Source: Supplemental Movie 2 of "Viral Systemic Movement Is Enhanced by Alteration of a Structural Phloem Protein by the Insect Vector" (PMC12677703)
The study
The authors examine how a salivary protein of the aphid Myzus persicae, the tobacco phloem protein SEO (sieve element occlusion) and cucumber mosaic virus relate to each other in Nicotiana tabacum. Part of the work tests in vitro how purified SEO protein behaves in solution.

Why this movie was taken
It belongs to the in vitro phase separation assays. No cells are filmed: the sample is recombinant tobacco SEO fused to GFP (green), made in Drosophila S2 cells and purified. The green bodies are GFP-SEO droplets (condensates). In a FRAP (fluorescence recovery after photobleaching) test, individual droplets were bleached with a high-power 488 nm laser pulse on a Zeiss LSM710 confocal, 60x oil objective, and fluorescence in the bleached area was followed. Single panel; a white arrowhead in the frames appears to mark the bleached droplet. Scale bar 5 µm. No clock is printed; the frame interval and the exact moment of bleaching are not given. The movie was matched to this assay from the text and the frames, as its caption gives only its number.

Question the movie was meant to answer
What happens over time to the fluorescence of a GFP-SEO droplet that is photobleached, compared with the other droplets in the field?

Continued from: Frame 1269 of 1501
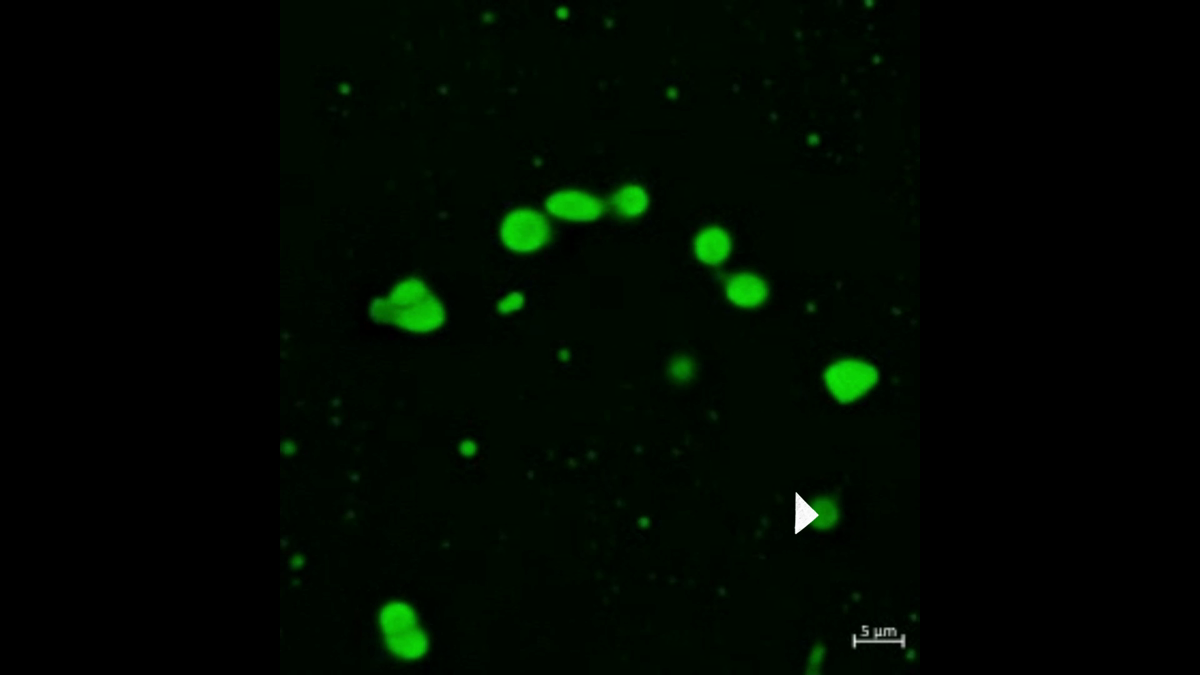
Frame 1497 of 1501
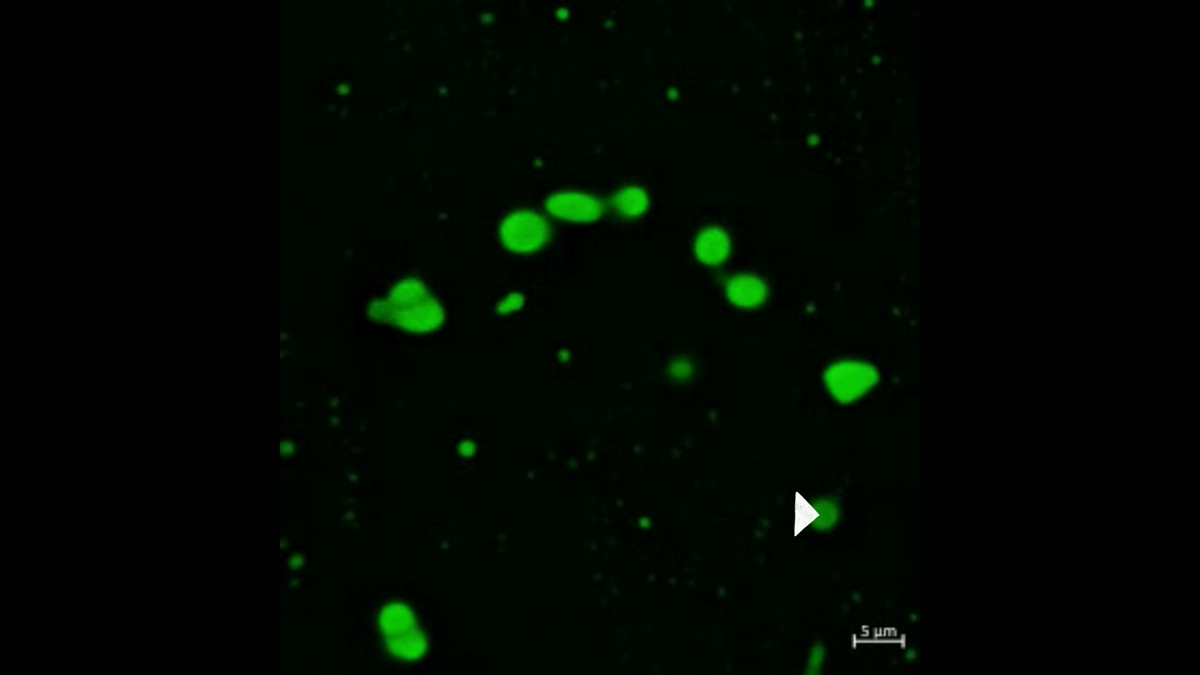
The bleached SEO-GFP droplet ends the movie only partly recovered, at about half its starting signal. It shows no change beyond flicker since the last look, while the large unmarked bodies faded by about 3% more; relative to them it stands at nearly 60%. Exchange of fluorescent for bleached protein is therefore now very slow, or hidden by imaging fade and focus loss.

Across the movie, the droplet lost about 97% of its signal, refilled first at the rim and then at the centre, and levelled off. At least some SEO-GFP is probably mobile, but the plateau could reflect a bound, gel-like fraction or too little fluorescent protein in solution. Without a known frame interval, no recovery rate in seconds follows.

The angular body never rounded and no touching bodies fused, which suggests slow relaxation. The neck and thin bridge have dimmed to half or less of their first level, far more than the large bodies, so they no longer tell whether the protein there persists. Most bodies, the target included, now show slightly smaller outlines, while the specks are brighter and more numerous. That is more easily explained by focus moving off the droplets' widest level than by protein leaving them. The faint wisp at the target's edge resolves into separate specks and is even less likely to be a supply route.

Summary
Purified tobacco SEO-GFP concentrates into dense bodies without any cell or membrane, leaving only a faint signal in solution. Frames 1-28 are a stable pre-bleach baseline, and frame 13 marks an isolated round droplet about 3.2 µm across at half brightness. Near frame 30 this droplet drops in one step to about 3% of its signal while keeping its size, so the laser probably destroyed fluorophores and left the protein in place. The faint signal around it also darkens, out to about 7-8 µm. The droplet then recovers to 34% by frame 261, 45% by frame 517 and 50% by frame 773, and stays near 50% to the end. It fills from the rim inward: its centre is about 20% dimmer than its outer zone near frames 100-150, and the difference is gone by frame 773.

The angular body never rounds and touching bodies never fuse, which suggests slow, viscous or partly gelled material. Focus drifts slowly: the small dim droplet and the small lobe of one cluster lose nearly half their signal, necks and bridges fade, and specks brighten in place. The fading bridges therefore say little about the material. No clock is shown, so no rates in seconds follow.

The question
The bleached droplet recovers partly, while the other large droplets stay bright and fade gradually to about 87%. Corrected for that fade, recovery ends at nearly 60% and is still creeping up. On the display scale, half of the raw gain is reached roughly 160 frames after the pulse, where each separate image is held for about six frames.

The movie shows clearly that recovery is incomplete within the filmed period, but only partly why. Filling from the rim supports entry of unbleached SEO-GFP followed by slow internal mixing, so at least part of the protein is mobile. The plateau does not measure an immobile fraction: a whole-droplet bleach mixes internal mobility, surface crossing and supply from a solution that was itself bleached, and focus drift adds error. In other systems, classical FRAP reports how dynamic interactions are but does not by itself prove liquid phase separation [PMC9758202].

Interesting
1. The ring appears only after an evenly dark start, then closes. In models, surface-limited exchange gives even recovery, while slow mixing in the dense phase gives inward filling [PMC11424094], so SEO mixing inside the droplet probably takes a sizeable part of the recovery time. Confidence is moderate, because compression blurs the faintest frames. Test by bleaching half a droplet and comparing droplets of different sizes.

2. The solution around the target darkens with the pulse and refills over more than 200 frames, about as slowly as the droplet, without fully matching distant solution. Freely diffusing protein would refill this zone quickly unless the images were taken very fast. The faint glow may come from slow SEO assemblies, protein stuck to the glass or out-of-focus droplets, and its loss may starve the droplet. Confidence that it darkened is high, but low for the cause, since compression distorts such faint levels. Test with raw intensities, and bleach solution alone.

3. The seam in the isolated peanut-shaped pair deepens steadily, with its dip about 5% below the lobes at the start and about 20% at the end. SEO may gel or form a skin that blocks fusion, but specks brighten in place over the same frames, so the deepening is probably focus drift; the persistence of the seam is the safer finding. The growing number of visible specks likewise needs no new condensates. Test with focus-locked z-stacks and by bleaching one lobe of a pair.

